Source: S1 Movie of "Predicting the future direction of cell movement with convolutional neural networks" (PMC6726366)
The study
The authors train a convolutional neural network (CNN) on single image patches of migrating cells and test whether it can tell which of four diagonal directions a cell will move in next. The true direction is taken from manual tracking, at the time net displacement exceeds 18 µm (an average cell diameter).

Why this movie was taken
It overlays the network's predictions on the raw time series of one of three cell types. NIH/3T3 mouse fibroblasts, with no treatment described, were plated sparsely on fibronectin-coated glass and filmed in phase contrast (20× objective, 37°C, 5% CO2); there is no fluorescent marker. It is a single panel. Each box shows the patch given to the network, centred on the tracked cell; box colour and text give the predicted direction: red, upper right; blue, upper left; green, lower left; yellow, lower right. Not every cell is boxed. Images were collected every 5 min; whether every movie frame is one such step is not stated. No clock or scale bar is visible in the frames checked.

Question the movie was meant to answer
How does each boxed cell's shape and subsequent movement compare with the direction written on its box?

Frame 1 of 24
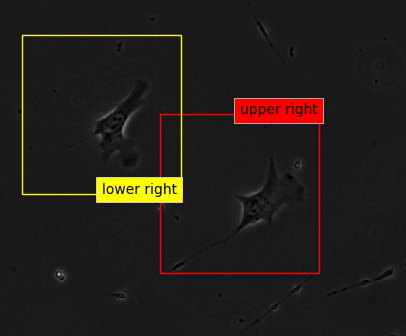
These NIH/3T3 fibroblasts crawl alone on fibronectin, sparse enough that neighbours and chemical gradients probably steer them little, so direction should come mostly from each cell's own polarity. In fibroblasts generally, Rac- and Arp2/3-driven actin assembly pushes out a flat lamellipodium, integrins grip the fibronectin, and Rho-driven myosin contraction pulls the body forward and peels off the rear. Shape therefore records which side is pushing and which is being dragged, and the movie tests whether that record, read from a single image, foretells the next move.

The cell predicted to go upper right is already clearly polarised: it spreads a broad, thin lamella that way, while a long tail with a swollen, probably still adherent tip stretches out opposite. Side spikes suggest additional anchor points or older protrusions. Its label fits this front–rear axis.

The cell predicted to go lower right is less decided. It extends a blunt arm toward the upper right and a rounded, dark lobe toward the lower right, with a fine process, perhaps a retraction fibre, on the far side. Two competing fronts probably share its actin machinery, and the network has favoured the lobe. The beaded strands nearby may be shed tails or very thin cells. One frame shows no movement, so both predictions remain untested.

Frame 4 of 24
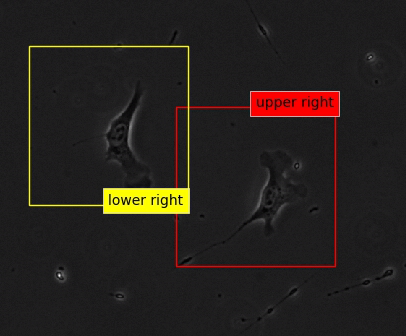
Both fibroblasts have begun moving as labelled, but they rebuild their fronts differently. In the lower-right cell the competition noted earlier is resolving: its lower lobe spreads steadily into a broad lamella, while the opposing arm loses its blunt end and tapers like a tail. The nucleus shifts down and right, so the favoured front is now pulling the body. Probably Rac-driven actin assembly has concentrated there as contraction dominates in the losing arm.

The upper-right cell keeps its axis while swapping protrusions. Its lamella first collapses into narrow, dark-tipped arms and its left spike withdraws; then the upward spike fans into a new lamella and the right-hand front partly respreads. That spike was therefore not merely an anchor or old remnant, as I suggested. The body advances faster than the tail tip, which creeps after it, consistent with adhesions that slip under tension. Long-lived rear drag may preserve direction while individual fronts come and go.

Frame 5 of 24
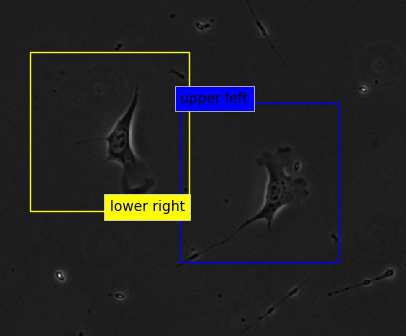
The right-hand fibroblast continues toward the upper right even as its label flips to upper left, so the switch reflects a changed silhouette rather than a turn so far. Its upper lamella has broken into two dark-tipped lobes, one leaning left, probably thick ruffling edges on either side of a thinner sheet. This may be what swayed the network, while the right-hand lamella has actually broadened. Meanwhile the lower protrusion shrinks from a blunt foot to a spike, and the tail's swollen tip slides toward the body, leaving a fine strand behind. That tip now moves farther than the nucleus, reversing the earlier lag: rear adhesions are probably yielding to stored tension and actomyosin pull.

The other cell stays consistent with lower right, though its step is mostly downward. Its lower lamella extends with a dark, probably ruffled rim, the upper arm thins and retracts, and the fine side process remains attached.

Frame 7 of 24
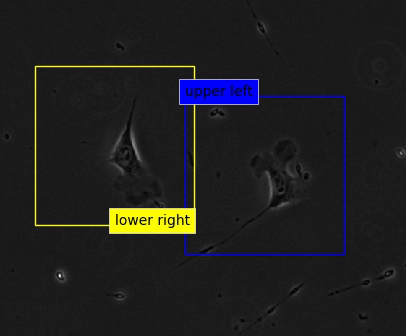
The right-hand fibroblast is shifting its protrusive activity upward and left before its body turns. Its upper lobe swells into a rounded lamella and a second lobe curls left. The right-hand lamella, broad earlier, draws into a dark-tipped arm and then fades to an indistinct edge, having either retracted or become very thin. The nucleus still steps up and right, so "upper left" matches the newest protrusions but not yet the movement. Probably Rac activity has moved among the fronts, while older adhesions still set where traction acts. The lower spike is gone. The tail swelling slides inward faster than the nucleus while the fine strand's far end barely moves, suggesting tail material is being reeled in ahead of final release.

The left-hand cell keeps moving down and somewhat right, matching its label. It widens its ruffled lower lamella, shortens its upper tail, and loses the fine side process, leaving only a speck. That fits a retraction fibre that thinned and broke or detached, freeing one rear anchor.

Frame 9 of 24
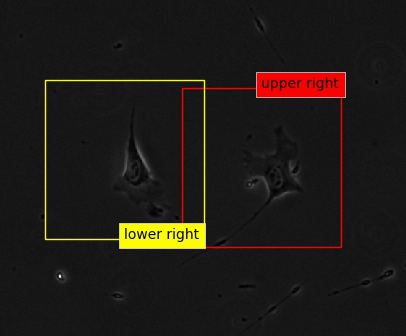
The right-hand fibroblast now begins to follow its newer fronts. Its body first climbs almost straight up, then edges slightly left, away from its earlier rightward drift. Its curled left lobe flattens into a broad sheet whose edge becomes thin and ragged, while the upper lobe narrows to a dark tip and then fans out again. The indistinct right side sharpens into a spike between concave edges, so its lamella probably retracted around a remaining anchor under actomyosin tension. "Upper left" thus partly anticipated this turn, yet the label returns to "upper right" just as the leftward drift appears. The drifting particle at its left flank is not a protrusion. The tail swelling keeps sliding bodyward along a strand whose end stays put.

The left-hand cell keeps moving down and right, as labelled. Its nucleus advances about as far as its ruffled front, its left corner pulls in and its tail shortens: the body is catching up with an established lamella, probably through contraction against front adhesions.

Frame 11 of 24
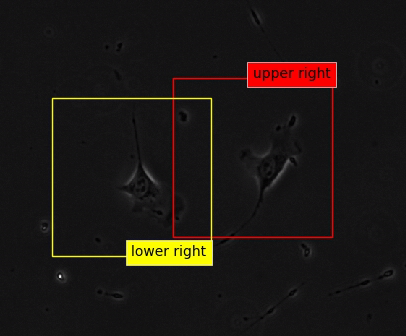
The right-hand fibroblast has released its right side and is turning. Its right-hand spike thins and then vanishes, while the body and nucleus move steadily up and left. Loss of that anchor probably let contraction draw the body toward its remaining grips. A small bright bead that has lain on the dish beside this flank since the start now moves with the cell, trailing a fine thread whose foot stays at the bead's old position. It has therefore probably stuck to the cell surface and is being pulled; it is not a protrusion. The front is unstable: the upper lobe fans into a rounded lamella and then breaks into dark-tipped pieces, while the left sheet condenses into a narrow arm. "Upper right" fits the body's new tilt but not this step, although the scored distance may not be complete. The tail now bends, so its adhesions probably still hold the old line as the body swings away.

The left-hand cell moves mostly down and somewhat right, matching its label. Its thin lamella bulges rightward past a stationary speck, the left corner sharpens, and the tail draws into a finer strand. Its tip barely moves, so the rear is now being stretched rather than shortened.

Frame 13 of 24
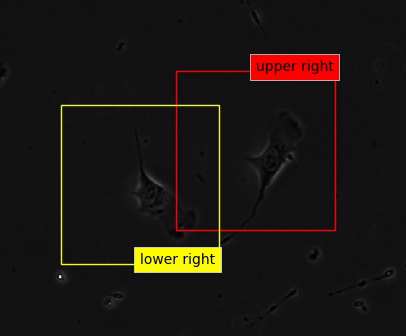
The left-hand cell is releasing its rear and turning fully along its front. The stretched tail holds and thins at first, then its tip jumps bodyward, shortening the strand in one step. Tension built as the body advanced probably broke or detached some of the tail's adhesions, although a remnant too thin to see could persist. The left corner is also drawn in to a short spike between concave edges, while the lamella narrows into a lobe at the lower right with a dark, ruffled rim. The nucleus now moves about as far right as down, so "lower right" fits better than when its steps were mostly downward.

The right-hand fibroblast pauses, then rebuilds its fragmented upper front into one rounded lamella and climbs, edging right as labelled: the leftward turn has not lasted. Its left arm tapers to a spike, suggesting traction has returned to the upper front. The captured bead sits against the right flank and lags behind the nucleus, its thread still running back to the same foot, so it is probably gripped by the cell while tethered to the dish. The bent tail still holds.

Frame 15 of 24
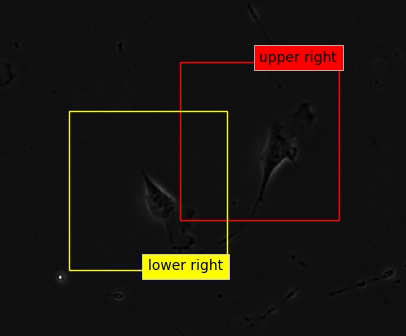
Both fibroblasts are moving along their labelled axes while side and rear anchors give way. The left-hand cell's tail collapses in a second jump, about twice as long as the first, and then its tip holds. In fibroblasts generally, narrow rears retract irregularly and abruptly (PMC10881163). The left spike is also absorbed, leaving a compact, tapered body. The nucleus moves right and down in similar measure, probably as contraction meets less rear resistance, while the lamella reaches ahead as a thin sheet with a patchy, ruffled rim. That front now nears the neighbour's tail, so contact could soon influence it, though none is evident.

The right-hand fibroblast swings its front rightward: the rounded lamella shifts, then narrows into a lobed upper-right arm, leaving a short stub on its left. The left spike persists at first, then pulls in. A dark hook forms around the captured bead on the right flank, probably a small ruffle folding against it. The nucleus follows the front, still more up than right. The tail thins while its distant swelling stays nearly still, suggesting that remaining adhesions are stretching it rather than letting it slide.

The leading edge of a third, unboxed fibroblast has entered the field on the far left as a thin lamella with a dark rim.

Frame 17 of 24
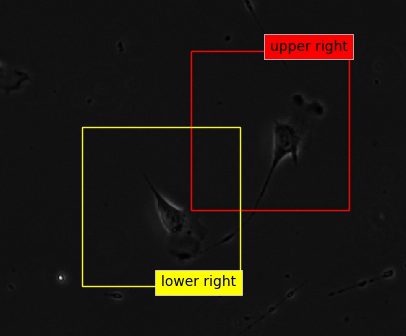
Both fibroblasts keep following their labels by cycling their fronts while their rears drag. The left-hand cell's narrow front fans into a wide, thin lamella, then rounds up with a thick dark lower rim, probably ruffling where the edge lifts or stalls. Its nucleus advances down and right, yet the tail tip hardly moves, so the tail is drawn into a long strand again. After its earlier jumps, this fits stick-slip adhesion: tension builds, some grips fail, the remainder hold. The lamella now lies against or very near the neighbour's tail end, without evident recoil or turning.

The right-hand cell spreads a broad sheet over its upper right, which then breaks into two dark-tipped lobes. The body climbs first, then slows and moves more rightward than upward, fitting "upper right" better than before. The hook at its flank is gone. A dark, backward-pointing spike now runs from the body to the fixed foot of the bead's thread, so the cell is probably pulling out membrane or the tethered bead itself as it moves away. The tail swelling stays put while the body advances, so the tail is being stretched rather than sliding. The strand beyond it disappears at or beneath the neighbour's lamella, which hides where it is anchored.

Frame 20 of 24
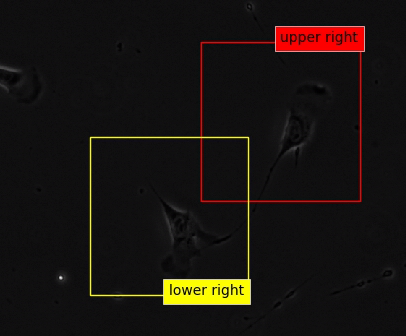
The left-hand cell's front splits as it meets its neighbour's tail. One part becomes a dark arm that reaches rightward until it joins or overlaps the tail swelling, while a lower lobe spreads down and slightly left. The swelling holds still until the arm arrives, then seems to shift slightly toward this cell, opposite to its earlier slide. The arm may have gripped and tugged it, though overlap could blur where one cell ends. Without recoil, classic contact inhibition is not evident, but the fork may mean the tail is redirecting protrusion. The nucleus still steps evenly down and right as labelled, between the two fronts, and the tail tip now slides along with it.

The right-hand cell moves almost diagonally, its best match yet to "upper right". Its lobed front draws back into a short ragged sheet, fans out broadly, then gathers a thick, probably ruffled cap. Its backward flank spike thins into a thread with a bead-like swelling close to the body, probably the captured bead again, and the thread's foot has not moved.

The third, unboxed fibroblast crawls in from the left behind one crescent-shaped lamella with its nucleus following, a simpler polarity than either boxed cell shows here.

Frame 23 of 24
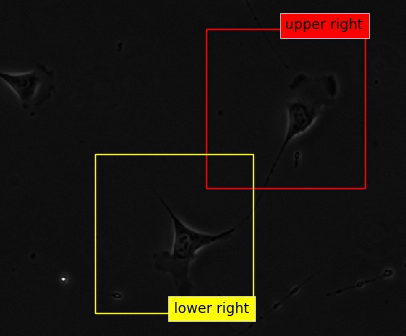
The left-hand cell is being held between grips while its free front pulls it down. Its edge between tail and right-hand arm tightens into a smooth concave arc, and the lamella beneath the arm retracts, leaving a straight, tapered arm that still reaches the neighbour's tail. The arm has thus probably become a tensed anchor more than a leading front. Its tip edges slightly toward the neighbour, so this interval does not support the tug I suggested. The lower lamella splits into a left lobe and a downward arm; the label reads "lower left" for a single frame, but the nucleus keeps moving mostly down with slight rightward drift.

The right-hand cell lets go of the bead on its flank. The bead first separates from the cell edge, still on its thread, and then springs back toward the fixed foot by about a third of the thread's length as the body departs, so the thread was under tension and the cell had been pulling on it. This interval's largest step up and right spans the release. It may have removed a small brake, but the cell took a longer step earlier with the bead still attached. The ruffled cap also breaks up and respreads as a broad sheet.

The third fibroblast keeps moving right and somewhat down behind its single broad lamella.

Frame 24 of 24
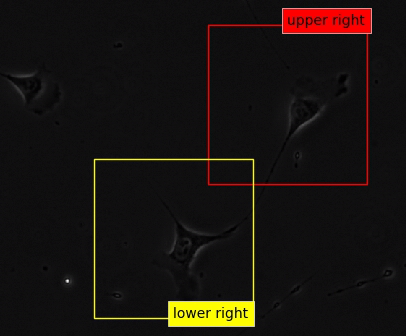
The right-hand fibroblast shifts its protrusive activity rightward again. The left side of its broad sheet loses its dark rim and becomes very thin, while the right edge advances and breaks into two dark clumps, probably ruffles. Its nucleus steps up and right, still more up than right, so "upper right" holds. The released bead stays behind, almost where it lay before the cell reached it, and its thread has shrunk to a small dark remnant at the foot, probably slack material drawing together now that the cell no longer pulls.

The left-hand cell moves almost straight down, with a hint of left, so only the "lower" half of its label fits this short step. Its left lobe fades or withdraws as the downward lamella broadens, suggesting that front is winning. The right-hand arm barely moves and now runs smoothly into the neighbour's tail, consistent with a tensed link, though overlap remains possible. Overall, shape has forecast persistent axes better than individual steps, probably because anchors outlast fronts.

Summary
Fibroblasts crawl by extending a thin lamella, gripping fibronectin and contracting the body forward while rear adhesions yield. No molecule was labelled, so Rac, Rho and integrin roles come from other work. The left cell began with two competing protrusions; its lower lamella won by about frame 4. The cell advanced down and right, and its tail released in two jumps between frames 12 and 14, the second about twice as long. Its front forked at the neighbour's tail by frame 20. By frames 23–24 its right arm looked like a tensed anchor, while the lower lamella pulled it mostly downward. The right cell went up and right (frames 1–6), climbed almost straight up (6–8), drifted up and left after changing fronts (8–11), then resumed up and right (13–24). It repeatedly collapsed and rebuilt its lamellae along a long-lived tail. A third, unboxed fibroblast entered from the left from about frame 13 and moved right behind one crescent-shaped lamella. Fronts in the boxed cells changed faster than overall axes, probably because persistent adhesions preserve polarity. If each frame is 5 minutes, the movie spans about 115 minutes, but this spacing is unconfirmed.

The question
The movie answers this partly. Between frames 1 and 24 both cells' net displacement matched their prevailing labels, lower right and upper right, although each moved about 1.7–1.8 times as far vertically as horizontally. The shapes usually agreed too, with a leading lamella opposite a tail (frames 1, 13 and 17). The "upper left" label lasted from frame 5 to frame 8. It first appeared while the right cell still moved rightward, but at frame 8 it was followed by three steps that were equally up and left. By frame 9 "upper right" had returned, mismatching the next two steps but not the later path. A single "lower left" at frame 22 was followed by steps mostly down and slightly right. With two boxed cells and no scale to locate 18 µm, individual predictions and accuracy cannot be scored. In the authors' attribution movies of another 3T3 fibroblast (S4 and S5), the strongest signal lies on the concave flanks of the cell body, with a weaker signal at the protrusion, so flank curvature may sway labels as much as the front does.

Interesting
First, the left cell's arm joins or overlaps its neighbour's tail (frames 20–24) without obvious recoil. The tail may provide a foothold or adhesive junction that splits the front. Confidence is low to moderate; membrane labels, N-cadherin imaging and laser cutting would separate overlap from a tensed link.

Second, the right cell's tail swelling slides bodyward in frames 1–10 while the strand's far end stays put as long as it is visible; the swelling then stops until the neighbour's arm reaches it. A swelling on an unboxed strand near the top also moves steadily along it and has left the field by frame 23, so that strand is probably an offscreen cell's tail. The beaded strands below shift a little without travelling. The movement is clear, the mechanism uncertain. Membrane, actin and paxillin imaging with myosin inhibition would test contractile reeling.

Third, the right cell captures a bead already lying on the dish in frame 1. It draws the bead away from frame 9 onward on a thread with a fixed foot, and releases it at frames 22–23, when it springs partway back. Other work shows that beads bound to a 3T3 lamellipodium are carried rearward mainly by actin turnover (PMC5299216), but here the bead mostly follows the body. Confidence is high that it was there beforehand and was pulled, and low about what it is: debris or another cell's remnant. Whether its release freed the cell is doubtful, because a longer step came earlier. Placing tethered beads of known stiffness in a cell's path would measure the pull.

